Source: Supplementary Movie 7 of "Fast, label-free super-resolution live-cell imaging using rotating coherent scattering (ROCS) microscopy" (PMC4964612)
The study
The authors develop a label-free method in which a 488 nm laser illuminates the sample obliquely from all directions during each camera exposure. Illumination is by total internal reflection, so mainly the part of the cell near the coverslip is imaged, with dark-field detection. They test it on living mouse macrophages and helical bacteria.

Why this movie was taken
To examine a living J774 mouse macrophage at a high frame rate. There is no dye: brightness is scattered laser light and reflects local changes in refractive index. False colour runs from black (low) through red and yellow to white (high). The single panel shows part of the cell at the left; the bright spot just to its right is described in the paper as a 350 nm glass bead. The text links Movies 7 and 8 to an image series and its frame-to-frame difference series; this file appears to be the direct images, but its short caption does not say so. Frames are 23 ms apart (44 Hz), with the clock running from 0.000 to 9.177 s. No scale bar is shown.

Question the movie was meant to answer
What changes, if any, can be seen in the cell and at its edge on this short timescale, and where?

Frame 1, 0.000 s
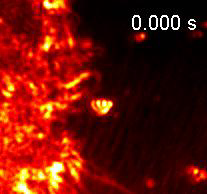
The ventral surface and free edge of a living J774 macrophage are in view, where this phagocyte grips the substrate and explores its surroundings. In macrophages generally, actin polymerises beneath the membrane to push out ruffles and filopodia, myosin and adhesions pull back, and thermal forces keep the membrane and cortex jittering. A filopodium that touches a particle can bind it and draw it in, usually over seconds to minutes. At 23 ms per frame, the recording can test which parts of the cell fluctuate fastest, and whether the edge engages the 350 nm glass bead nearby.

At the start the cell is attached and its margin is uneven. Its basal layer scatters as a dense mosaic of granules and short rods, probably vesicles, adhesion sites and cortical actin bundles lying close to the glass, though without labels none can be identified. Two stubby, rod-like structures at the margin point outward near the bead and could be filopodia or bundled cortex; a faint arc beyond the longer one may be thin membrane. Farther along the edge, a dim fibre extends over the bare substrate, either a filopodium or a retraction fibre. A dark gap separates the bead from the strongly scattering margin, so contact is not evident; the bead's internal pattern is probably coherent interference. One frame cannot show whether any of these structures is moving.

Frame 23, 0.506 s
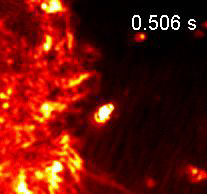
The macrophage holds its grip while its basal contents keep fluctuating. Over half a second, the coarse margin, the longer rod near the bead and the dim fibre over bare substrate all stay in place, so the edge neither advances nor retracts measurably. Deeper in the cell, the scattering pattern loses about a fifth of its correlation from one frame to the next and about a third within 0.25 s, far more than the margin does. A short rod-like scatterer behind the margin fades, returns as a granule and then as a streak of another slant, and is gone by about 0.35 s. Vesicles jostled thermally or by motors, or small height changes of the basal membrane, could do this. The study reports that such interior flicker is absent in a fixed J774 cell, so it needs structures that are free to move. The shorter marginal rod dims without clear withdrawal, perhaps by lifting slightly.

The bead moves fastest, wandering back and forth with no net approach to the cell. This looks like Brownian motion, but it stays more local than expected for a free 350 nm bead, so something probably restrains it, perhaps a weak tether. Its changing internal pattern suggests that movement during each exposure contributes, as well as the interference I proposed earlier.

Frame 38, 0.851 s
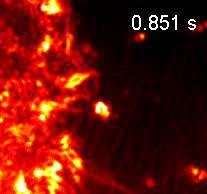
The macrophage is now reshaping a small part of its margin while the rest of the edge holds. The longer rod near the bead starts to widen by about 0.55 s, is clearly broader by 0.62 s and stays so, becoming a spindle with brighter borders. Its base and tip hardly shift, so this is not extension. Actin assembly, typically tens to hundreds of nanometres per second in cells, is probably too slow to build this width in about 0.1 s. More likely an existing bundle or membrane fold splayed, tilted or settled nearer the glass; altered interference between neighbouring scatterers could also contribute.

Beside it, the shorter rod thins and bends, and its inner end briefly looks like a loop near 0.69 s, perhaps a vesicle or membrane fold passing close to the glass. The faint arc still spans the tip, consistent with thin membrane.

The bead keeps jittering locally, with a gap still separating it from the strongly scattering margin, so neither capture nor a directed response is evident.

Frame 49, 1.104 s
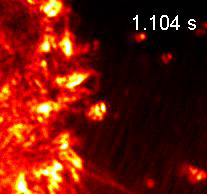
A second marginal structure now changes much as the spindle did, suggesting that local rearrangements recur along this macrophage's edge. The narrow rod beyond the spindle, on the side away from the bead, keeps its form until about 1.01 s, then brightens and broadens toward the cell interior by 1.104 s, with little outward extension. A bundle or membrane fold settling nearer the glass, or a vesicle arriving beside it, would fit this speed better than new actin assembly. The spindle keeps its shape while the granule at its inner base brightens more gradually. Just outside the broadened rod, faint scatter shifts outward slightly, perhaps thin membrane fluctuating, though this is too weak to call protrusion.

The bead ends displaced toward the cell, dimmer and more spread out, probably from faster motion during the exposure or a slight lift from the glass. A gap remains, so capture is still not evident. A small particle appearing over bare substrate by 1.058 s and shifting by 1.104 s probably diffused in from the medium.

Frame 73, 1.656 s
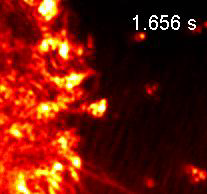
The macrophage now appears to draw part of its cortex slightly inward while its outermost membrane stays out. From about 1.3 s, the large granule cluster and the broadened narrow rod shift gradually toward the cell interior, and the spindle less clearly. Particles resting on the glass hold still, ruling out stage drift. Such coordinated motion would suit an actomyosin pull or a tilting cortex. The faint arc beyond the spindle barely moves, so this is not retraction of the whole edge. Farther along, near the dim fibre, the paired-border rod shortens to a compact scatterer by 1.656 s, probably by partly lifting from the glass.

The bead still wanders locally, brightening and moving toward the cell near 1.38 s before returning. Meanwhile a fainter particle, probably smaller, crosses the open medium, a contrast that supports restraint of the bead. Faint scatter intermittently spans the gap, most visibly at 1.656 s; this may be a thin filopodium or tether, but contact remains unproven.

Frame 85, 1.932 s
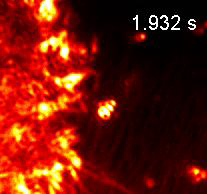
The macrophage still has not captured the bead. Faint scatter seems to join the two through about 1.70 s, but a dark gap has opened by 1.932 s, when the bead lies farther from the edge, mostly after a jump following 1.886 s. A short prong stays at the margin, so at least part of that scatter belonged to the cell, probably a thin process or membrane fold. No strand stretches or recoils as the bead leaves, which weakens my suggestion of a visible tether; a thinner link, or weak adhesion to the glass, could still restrain it. The smaller particle wanders farther and nearly vanishes by 1.932 s, probably diffusing out of the evanescent field.

Within the margin the inward draw goes on: the broadened rod, the uppermost granule cluster and, less, the spindle keep shifting toward the cell interior, while the faint arc, dim fibre and particles on the glass keep their places. That persistence fits an actomyosin pull or a slowly tilting cortex better than a brief flicker. Beyond the broadened rod, a thin streak wavers and then moves slightly outward from about 1.79 s, perhaps a flexible membrane fold bending rather than growing.

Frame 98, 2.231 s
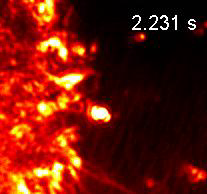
The macrophage does not reach out as the bead comes back to it; parts of its margin are still creeping inward, so the approach is the particle's motion. The bead is still well out at about 2.07 s, drifts back by 2.185 s, then brightens sharply as it nears the edge at 2.231 s. It has probably sunk deeper into the evanescent field near the glass, although interference with nearby membrane could add to this. The marginal prong does not lengthen to meet it, and the faint scatter now between them cannot show binding. This return fits restrained Brownian motion better than active pulling.

The rod, the spindle and the uppermost cluster each shift slightly farther toward the cell interior. A thin process beside that cluster now leans outward instead of lying along the margin, perhaps membrane left standing as the cluster draws back. The spindle's inner base gradually merges with its neighbouring granule into one tapering strand that points into the cell, perhaps a cortical bundle or fold settling along the glass. Beyond the broadened rod, a granule brightens steadily while the thin streak shortens to a compact spot. That suggests the streak's outward shift was bending or tilting of a membrane fold, not lasting growth.

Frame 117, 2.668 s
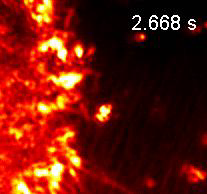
The macrophage again fails to hold the bead: it stays close to the margin until at least 2.300 s, but by 2.369 s it is dimmer and a dark gap separates it from the cell. It then jitters in nearly one place to 2.668 s. A thin slanted process remains at the margin, neither following the bead nor visibly recoiling, so the close approach left no sign of firm binding. A smaller particle entering the field at 2.300 s wanders farther than the bead, then fades almost completely by 2.668 s. It probably diffused away from the glass, which again points to restraint on the bead.

The spindle becomes blunter and thicker while the thin inner end of its tapering strand fades. That reversal suggests a fold or bundle lifting off the glass more than disassembling. Beyond the broadened rod, the compact spot lengthens into a tilted streak again by about 2.60 s, supporting bending or tilting over growth. The inward creep is now uneven: the broadened rod has almost stopped, while the uppermost granule cluster and the spindle still edge toward the interior. The faint arc and dim fibre hold.

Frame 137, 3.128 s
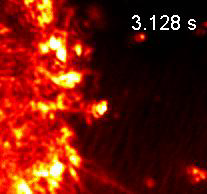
The macrophage and bead come close again by 3.128 s, mainly because the particle drifts inward while the margin stays put. The bead first jitters in place, brightening strongly at 2.737 and 2.898 s and dimming by 2.967 s, as expected if it bobs within the evanescent field, then shifts toward the cell. A thin strand running outward from the granules behind it, faint from about 2.83 s, is clearer by the end and nearly meets the bead. It could be a filopodium or membrane fold settling onto the glass. This makes a link more plausible than I last suggested, but interference between bead and edge could fake the join, and no pulling can be inferred from one approach.

The spindle's tapering inner strand fades, then returns in a new slant by 3.128 s, which again fits a fold or bundle tilting rather than being rebuilt. The compact granule beyond the broadened rod narrows and dims, probably by lifting slightly. The faint arc and dim fibre hold their places.

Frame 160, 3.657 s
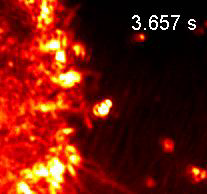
The macrophage again lets the bead go, and its thin marginal processes stay behind. Bead and edge appear joined at 3.312 s, when the bead's scatter stretches toward the cell, but a gap shows by 3.404 s and again at 3.657 s after another partial approach. The strand behind the bead still ends near the slanted process, and neither follows the bead outward. This weakens the link I raised at 3.128 s; brief contact or interference fits better than firm binding. A smaller particle entering by about 3.4 s roams much farther, so the bead still seems restrained.

The margin remains flexible without advancing. A faint process far from the bead, beside the uppermost granule cluster, gradually leans outward, probably pivoting at its base. The compact granule beyond the broadened rod widens into two prongs, while the spindle's inner strand fades, perhaps as membrane folds tilt. Behind the spindle, a short scatterer brightens by 3.312 s, then flickers and fades by 3.657 s, like a vesicle moving in and out of the evanescent field.

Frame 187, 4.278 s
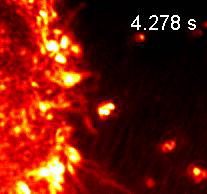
The macrophage reworks several marginal structures without moving the edge as a whole. The slanted process near the bead wavers at its base, but its outer tip now reaches steadily farther over the substrate, by about 0.4 of the bead's image width. A growing filopodium would look like this, as would membrane settling progressively onto the glass. The uppermost thin process also reaches farther and its tip bends outward.

From about 3.956 s the spindle loses its blunt, lobed form and tapers outward, as a thin strand brightens steadily from its tip. The strand follows the base of the faint arc, so it is more likely existing membrane settling toward the glass than a new filopodium. Beyond the broadened rod, the two prongs draw together into one spot while an elongated scatterer beside them brightens.

The bead's scatter overlaps the slanted process at 3.864 s, separates by 3.956 s, approaches again by 4.186 s and leaves by 4.278 s, with no sign of firm capture. Away from the cell, the fainter particle that had been roaming stops over one patch of bare glass by about 3.93 s and stays, brighter and steady. Particles here can therefore stick to the substrate without any help from the cell.

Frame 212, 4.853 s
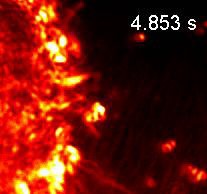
The macrophage is slimming the spindle at its margin without pushing that part of the edge out. Over about half a second the spindle's broad body narrows steadily while strong scatter spreads into the thin strand at its tip. That tip hardly moves and the faint arc still lies just beyond it, so a fold or bundle tilting onto the glass explains this better than actin-driven extension. Between spindle and bead, another thin process becomes clearer from about 4.55 s and is brighter by 4.853 s. It could be settling membrane or a short filopodium; slight growth cannot be excluded.

The slanted process behaves differently: it stays rooted while its tip moves on outward, by roughly a quarter of the bead's image width, whether the bead is near or far. The bead stays separate until about 4.76 s, then moves toward the cell, and its lobed scatter overlaps this process by 4.853 s. This is another close encounter, not proven binding, and the continued lengthening cannot be read as a response to it.

The uppermost granule cluster brightens again, making a height change likelier than lasting break-up, while the granule beyond the broadened rod fades.

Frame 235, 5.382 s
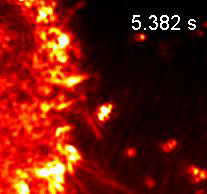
The macrophage lets the bead go again, and the slanted process stays rooted. The bead's lobed scatter pulls clear of this process by 5.037 s. It then keeps jittering locally, still apparently restrained, but its brightness swings: it dims sharply at 5.083 s and flares at 5.244 s, as expected if it bobs in the evanescent field. The process blurs at 5.106 to 5.198 s and sharpens again by 5.290 s, with its outer tip only slightly farther out. This suggests a flexible filopodium or membrane fold bobbing near the glass, with no sign that it follows or pulls the bead.

On the margin between this process and the dim fibre, a loop-like granule holds its form to 5.290 s, then becomes a short outward-leaning rod by 5.382 s. A fold or bundle tilting, or a vesicle shifting, suits that speed better than actin assembly. Beyond the spindle, one scatterer in the broadened rod's cluster swells and brightens, while its neighbours fade, again as if parts of the cortex were changing height. The thin process between spindle and bead shrinks to a faint spot, which favours settling and lifting over the slight growth I left open.

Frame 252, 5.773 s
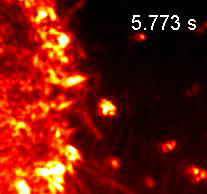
The macrophage lets the new marginal rod near the dim fibre fade, while a patch of its basal interior behind it becomes more strongly scattering. The rod keeps its form to 5.520 s, then dims stepwise to a small spot by 5.773 s. The inner granules stand out from about 5.635 s and persist. A fold or bundle lifting from the glass while vesicles or cortex settle behind it would fit, but the two changes need not be linked.

The bead approaches the slanted process again from 5.451 s, brightens strongly at 5.704 s as if dipping toward the glass, then moves off dimmer. At that peak the process looks bowed around it, and by 5.773 s it is straight again with its outer tip in place. This could be brief elastic bending, though interference with the bead's scatter could mimic it; neither shows capture. A smaller particle nearly vanishes at 5.566 s and one reappears nearby at 5.635 s, probably the same particle bobbing in the evanescent field.

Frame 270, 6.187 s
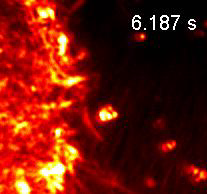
The macrophage reorganises its margin on the far side of the spindle from the bead, with no general advance. Between about 5.911 and 6.049 s, a compact granule there and those behind it along the edge become one short rod that persists, while scattering granules just inside it fade to thin strands by 6.187 s. Just outside, a small outward-leaning knob brightens from about 6.049 s, probably where a granule had faded by 4.853 s. Cortex or membrane folds tilting, some toward and some away from the glass, could explain these opposite changes; slight growth of the knob cannot be excluded. The spindle thins without its tip moving. Nearer the dim fibre, the broad, strongly scattering block at the margin begins to dim, perhaps as its outer part lifts from the glass.

The bead jitters beside the slanted process, but a gap remains. The process blurs, then sharpens and bows by 6.187 s while the bead is not touching it, so its earlier bowing need not reflect contact. A smaller particle roams widely and by 6.049 s overlaps the dim fibre; its scatter there then weakens, so lasting attachment is not shown.

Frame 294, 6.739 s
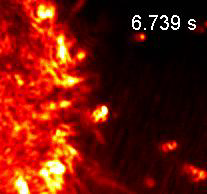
The macrophage's slanted process stays rooted, with its tip creeping slightly farther out, while the bead comes in over it and backs off again. The bead jitters outside the process until 6.555 s, moves in at 6.647 s, retreats by 6.693 s and is close again at 6.739 s. At each close approach the inner part of the process fades into diffuse scatter, and between them it is sharp again. Such quick recovery suggests blur or interference from the bead, or a flexible fold pushed briefly off the glass; contact is plausible, but binding is not shown.

Beyond the spindle, the knob contracts into a brighter compact spot by 6.279 s and holds its place, which argues against the outward growth I left open. The short rod behind it brightens and lengthens along the margin toward the spindle from about 6.46 s, probably as more cortex or membrane settles near the glass.

Near the dim fibre the opposite happens: the bright block at the margin dims and breaks up, and its strongly scattering border draws back, probably as this basal cortex lifts or is pulled inward. A smaller particle appears near the process tip at 6.555 s and close to the dim fibre later, then vanishes, so neither structure visibly retains it.

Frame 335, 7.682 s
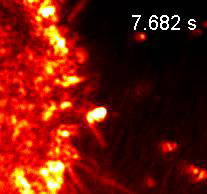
The macrophage may now have caught the bead: its jitter stops abruptly. Between 6.762 and 6.785 s, a single frame, the bead jumps about a third of its image width toward the cell and becomes a compact, bright, elongated scatterer beside the inner part of the slanted process. Its frame-to-frame steps then fall about tenfold, to the level of a particle stuck on the glass, and stay so to 7.682 s. Binding to membrane there would explain this, but so would sticking to the glass, as a fainter particle did earlier far from the cell. The process reappears straight, its tip slightly farther out, so I see no pulling or engulfment.

Near the dim fibre, the margin's bright block fades to small granules and the edge of strong scatter retreats, leaving a fan of thin fibres over the substrate. These resemble retraction fibres, and the dim outer scatter stays put, so cortex drawing back or lifting fits better than the whole edge withdrawing.

Beyond the spindle, the short marginal rod breaks into granules by about 7.222 s, and these grow into a slanted band along the margin. The knob dims and broadens into a faint ring, probably through height changes near the glass.

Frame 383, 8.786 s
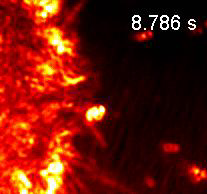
The macrophage may still hold the bead, but nothing here shows it drawing the bead in. The bead's jitter stays suppressed, and its centre creeps by about a tenth of its image width, partly toward the cell and partly along the margin, as its scatter becomes lobed and dimmer. The particle stuck on bare glass also dims and shifts by a similar amount, away from the cell, so a creep this small need not mean attachment to membrane; a height change or interference could mimic it. The slanted process keeps its tip in place and no cup forms, so engulfment is not shown.

Near the dim fibre, the strongly scattering border keeps retreating toward the interior and thin fibres stand out beyond it, probably as cortex pulls back or lifts while thin membrane stays attached.

Beyond the spindle, the marginal band becomes a compact bright block by 7.866 s, then gains an outward granule from about 8.418 s that joins it as a short branch. The spindle thins into a curved strand, while fine strands emerge between it and the band by 8.602 s. These are probably cortical bundles or membrane folds bending and settling near the glass. The granules behind the bead fade by 8.234 s, perhaps by lifting.

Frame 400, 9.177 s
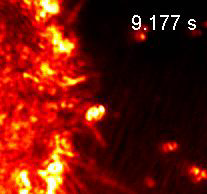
The macrophage's clearest change is now in its basal interior, while the bead stays arrested beside the slanted process. Behind the spindle, two compact granules stand out by 8.970 s; the one nearer the margin then fades and returns, and by 9.177 s the pair reads as one thin, slanted rod. Vesicles passing close to the glass, perhaps along a shared filament, or a cortical bundle settling there would fit. Fusion or actin assembly cannot be inferred.

The bead keeps its place and shape, and its slow creep is no longer measurable. Capture remains plausible, but so does sticking to the glass, and no cup forms.

At the margin, the band's outer branch thickens into a block, the spindle's inner end forks, and a short outward-leaning rod emerges toward the dim fibre by about 8.970 s. The spindle tip and dim fibre hold. Over nine seconds the faint outer edge has neither advanced nor retracted as a whole, but the strongly scattering border near the dim fibre has drawn back by most of a bead-image width while the slanted process now reaches more than one such width farther. This cell has therefore reworked its margin in opposite senses at neighbouring places.

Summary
A macrophage explores its surroundings with a membrane and cortex that actin and myosin deform and thermal forces jostle. Here the faint outer edge of a J774 cell showed no general advance or retraction over 9.2 s, but parts of its margin changed lastingly and in opposite senses. Basal scatterers lost about a third of their pattern within 0.25 s. A marginal rod broadened into a spindle, fastest at 0.55-0.64 s, then slimmed gradually from about 3.4 s. From about 1.2 s until 2.6 s, granule clusters and the spindle shifted inward while the outer arc stayed. From about 3.5 to 7.8 s a slanted process near the bead reached steadily farther out, by more than one bead-image width. Near the dim fibre, the bright border drew back slowly and then faster after about 6 s, leaving thin fibres beyond it.

The bead jittered in a confined area and repeatedly approached and left the margin. Between 6.762 and 6.785 s it jumped toward the cell and stopped, and it stayed nearly fixed to the end, without a visible phagocytic cup.

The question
The movie answers this partly. It shows clearly that the bead and basal granules change fastest, from frame to frame to tenths of a second. The study's fixed cell shows no comparable interior flicker, so this is not an artefact of the optics. Marginal rods and folds rearrange over tenths of a second to seconds, and the slanted process, inward-moving clusters and receding border change over seconds. The outer part of the dim fibre stays in place, while its base shifts slightly toward the slanted process. Frames at 0.55-0.64 s show the spindle broadening; 1.1 and 2.6 s the inward shift; 3.657, 6.187 and 7.682 s the process reaching farther; 5.5 and 9.177 s the receding border; and 6.762-6.785 s the bead's arrest. Scattering near the glass mixes lateral motion, height and interference, so the movie cannot identify actin, vesicles or adhesions, separate growth from settling, or prove that the cell captured the bead.

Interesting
1. The bead stops in one frame after many encounters, its steps falling about tenfold to those of a particle on glass. This could mean receptor or nonspecific membrane binding; my confidence is high for arrest, low for capture. A fainter particle stopped on bare glass by about 3.93 s and stayed, so sticking to the substrate is a real alternative. Gently pulling the bead with an optical trap, with membrane labelled and cell-free controls, would test this.

2. The slanted process lengthens whether or not the bead is close. If this movie shares the roughly 65 nm pixel of its companions, as its resolution suggests, the tip moves about 0.3 µm/s. Filopodia of HeLa cells overexpressing myosin X grew at about 0.07 µm/s [PMC6689027], so rapid growth or membrane settling progressively onto the glass are both open. I am fairly sure of the greater reach, unsure of growth. Simultaneous actin and membrane imaging, with and without an actin-assembly inhibitor, would help, as would varying the evanescent depth.

3. Granule clusters move inward while the outer arc stays, and later the bright border near the dim fibre retreats while faint membrane and fibres remain. Both could reflect cortical pull partly uncoupled from membrane, or cortex lifting. Confidence is moderate for the motion, low for the cause. Myosin inhibition with labelled cortex and membrane could distinguish pulling from tilting.

